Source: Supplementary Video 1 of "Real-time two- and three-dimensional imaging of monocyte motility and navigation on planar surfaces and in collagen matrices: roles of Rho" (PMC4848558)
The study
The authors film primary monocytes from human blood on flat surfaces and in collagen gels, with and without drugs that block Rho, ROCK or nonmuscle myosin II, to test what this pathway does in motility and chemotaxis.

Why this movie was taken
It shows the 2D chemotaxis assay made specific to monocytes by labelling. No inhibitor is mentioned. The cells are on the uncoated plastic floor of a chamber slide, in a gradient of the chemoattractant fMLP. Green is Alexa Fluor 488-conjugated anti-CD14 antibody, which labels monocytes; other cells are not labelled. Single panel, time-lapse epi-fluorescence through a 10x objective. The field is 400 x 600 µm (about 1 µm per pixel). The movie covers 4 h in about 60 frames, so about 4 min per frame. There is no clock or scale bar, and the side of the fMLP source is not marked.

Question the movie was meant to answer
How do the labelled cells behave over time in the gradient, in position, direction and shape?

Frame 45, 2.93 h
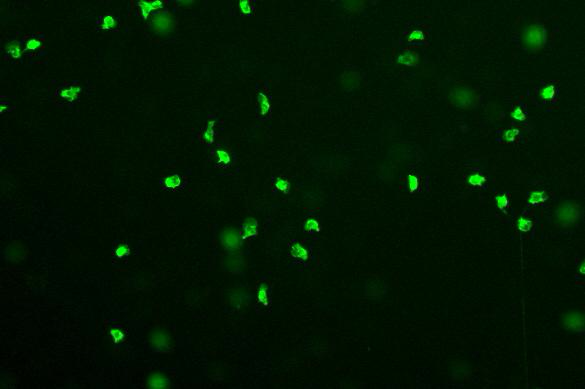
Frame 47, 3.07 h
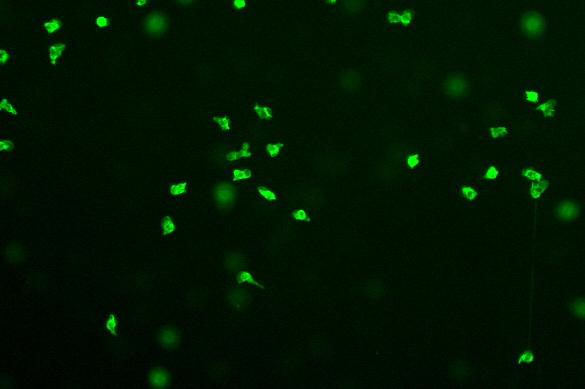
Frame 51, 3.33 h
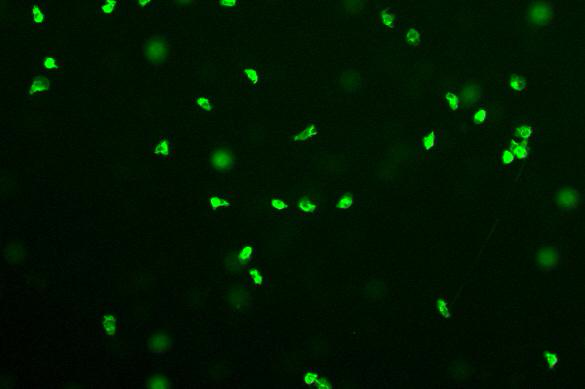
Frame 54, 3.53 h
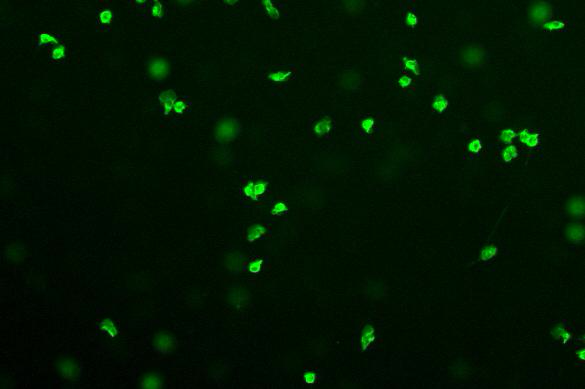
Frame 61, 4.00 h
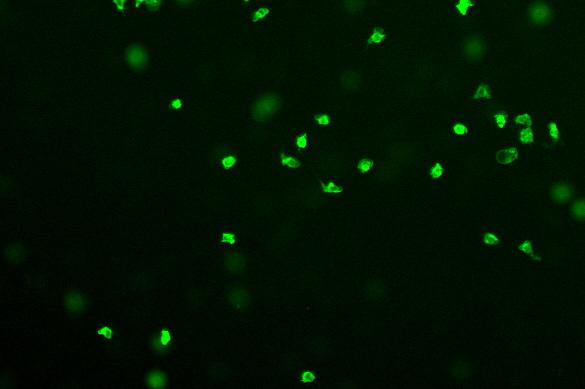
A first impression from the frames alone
The strand-attached monocyte swings sideways, then curves in toward the cluster as the strand shortens, leaving a slack remnant. Seen: the cell leaves the rear edge, runs sideways across the gradient to about 3.33 h, then curves back and up to the cluster. The span falls from about 155 to 110 µm between 3.33 and 3.53 h, mostly in the stretch next to the cell. The cell passes the cluster and trails a bent line at 3.87–3.93 h. Inference: the path looks like that of a cell on a pivoted line that it climbs or reels in, so a mechanical link may be steering it in competition with fMLP. A monocyte gathering in a strand by traction or phagocytosis would be unusual; free chemotaxis with a passively dragged fibre is the plainer alternative.

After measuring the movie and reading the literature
A thread-linked immune cell swings, then closes in
In one case, a human monocyte touching a long straight thread ran sideways, then turned and travelled toward the cells at the thread's other end while the thread shortened, but the film cannot show whether the thread pulled it or merely came along.

This is one event, and the test that matters most, whether the thread was under tension, cannot be run on this film. The alignment test splits: the thread predicts heading better than the gradient in 1 of 5 steps before the turn and 5 of 5 after it.

The thread and the cell's path are real. A faint line, above displaced control lines in most frames, enters at the lower edge around frame 32; its end follows the sideways moves of a lead monocyte, to which it visibly reaches by frame 38. A second cell appears on its lower part in frame 46. It runs left for five frames, turns in frame 51, closes on the cluster, passes it and finishes with a bent tail.

The span grows from 138 to 193 px, then falls to 65 px by frame 56. The line looks straight in 9 of 9 frames from 47 to 55, though tracing imposes some straightness across a dim gap and fails in frame 56. The gap moves with the thread and shows that most lost length lay next to the cell. A limp line left by a freely walking cell should sag, so a mechanical connection is favoured. That is an inference: slack above the focal plane would be invisible.

Steering is weaker. After the turn mean cosine is 0.91 toward the cluster and 0.71 toward the gradient; 5.9% of windows from other fast cells do as well toward some cell ahead. Over the whole path the two predict equally (about 0.58 and 0.56). In 12% of fast windows other cells approach a cell ahead by 80 px or more, and 2 of 50 other tracks show a comparable sideways run and reversal. Another cell at the lower thread end in frames 40-42 is out of the field in frame 43 while the thread persists.

What the thread is cannot be settled. It shows in the CD14 channel, but a fibre that binds antibody or fluoresces by itself would look alike. Brightness did not decide between ingestion, bunching and elastic shortening.

Figures 2 and 3 and the supplement do not show or mention the thread; long trailing ends in the paper belong to ROCK- or Rho-inhibited cells. Long nanotubes in human monocytes, and NK nanotubes that retrieve moving targets, are in print. Only the setting is new. None of the four other movies opened tests it fairly.

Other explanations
1. Free chemotaxis with a thread passively dragged (about 0.4). FOR: cluster and gradient lie in similar directions; 2 of 50 other tracks turn comparably; the sideways phase ignores the thread. AGAINST: a passive inextensible line should go slack as its ends approach, and this one looks straight in frames 47-55; slack out of focus or collected behind the cell would be missed.

2. Elastic membrane tether or nanotube that shortens by itself (about 0.3, as the nature of the thread; overlaps with the main explanation). FOR: bright in the CD14 channel; straight at most lengths; lengthens then shortens; mean signal per px rises from about 12 to 28. AGAINST: near the mark it only goes from about 20 to 23-32, so the rise is mostly loss of the dimmest part; a span of more than 150 µm is very long.

3. Monocyte gathers or ingests a foreign, fibrin or DNA strand (about 0.2). FOR: length lost next to the cell, tail left on it. AGAINST or undecided: cell-body signal is flat (17,281-20,671, no trend), but the strand is about 10% of the cell's signal or less, so this cannot decide.

4. Codec, drift or display artefact (under 0.03 for the thread as a whole). It is well above displaced null lines in most frames and moves with cells. Stage drift was not measured by registration; out-of-focus objects near (580,205) hold still in frames 54-61.

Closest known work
Nearest opened: PMC3480409 (passages): NK-cell membrane nanotubes; citing earlier work it states they help retrieve motile target cells (about 12% of killing events) and supports traction or anchoring. Same: thin connection linked to bringing moving leukocytes together. Differs: NK cell and target, mean lengths 3-13 µm, no chemotactic gradient.
PMC7933571 (opened, passages): nanotubes in primary human CD14+ monocytes, more with LPS but present without, tens to hundreds of µm. Same cell type and a plausible length; no chemotaxis or thread-guided movement in the passages read.
PMC7869423 (opened, passages): review, nanotubes grow and are withdrawn.
PMC5357912 (abstract only): nanotube length scales with cell migration distance.
PMC6222982 (abstract only): nanotubes up to 150 µm, including monocytes.
PMC4848558 (source, opened): long trailing ends under Rho/ROCK block; no inhibitor is mentioned here.
Left as new: only the setting, one monocyte in an fMLP gradient closing along a thread over 150 µm long, thread unidentified. Searches found nothing on a monocyte gathering in a strand.

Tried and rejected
Mass balance: signal ahead of the cell falls from 1162 to about 640 (frames 51-56), stubs behind add 220-400; noise and non-uniform brightness leave ingestion, elastic thickening and bunching unresolved. Apparent thickening mostly rejected: the part near the mark, brighter from the start, is what remains last. Cell halo as the source of thread signal rejected: other cells give a median of 0 at 15-35 px. First null (28-px linking limit) was biased toward slow cells and replaced by a 36-px limit and fast windows; linking errors at collisions remain. Under the first null the same event looked rarer (1.3% of windows approach by 80 px or more, against 12% in the fairer one); the fairer figure is the one used. Thread as a fixed-length pivot rejected. A ridge search of the whole movie found no other strand followed over frames, but would miss short ones.

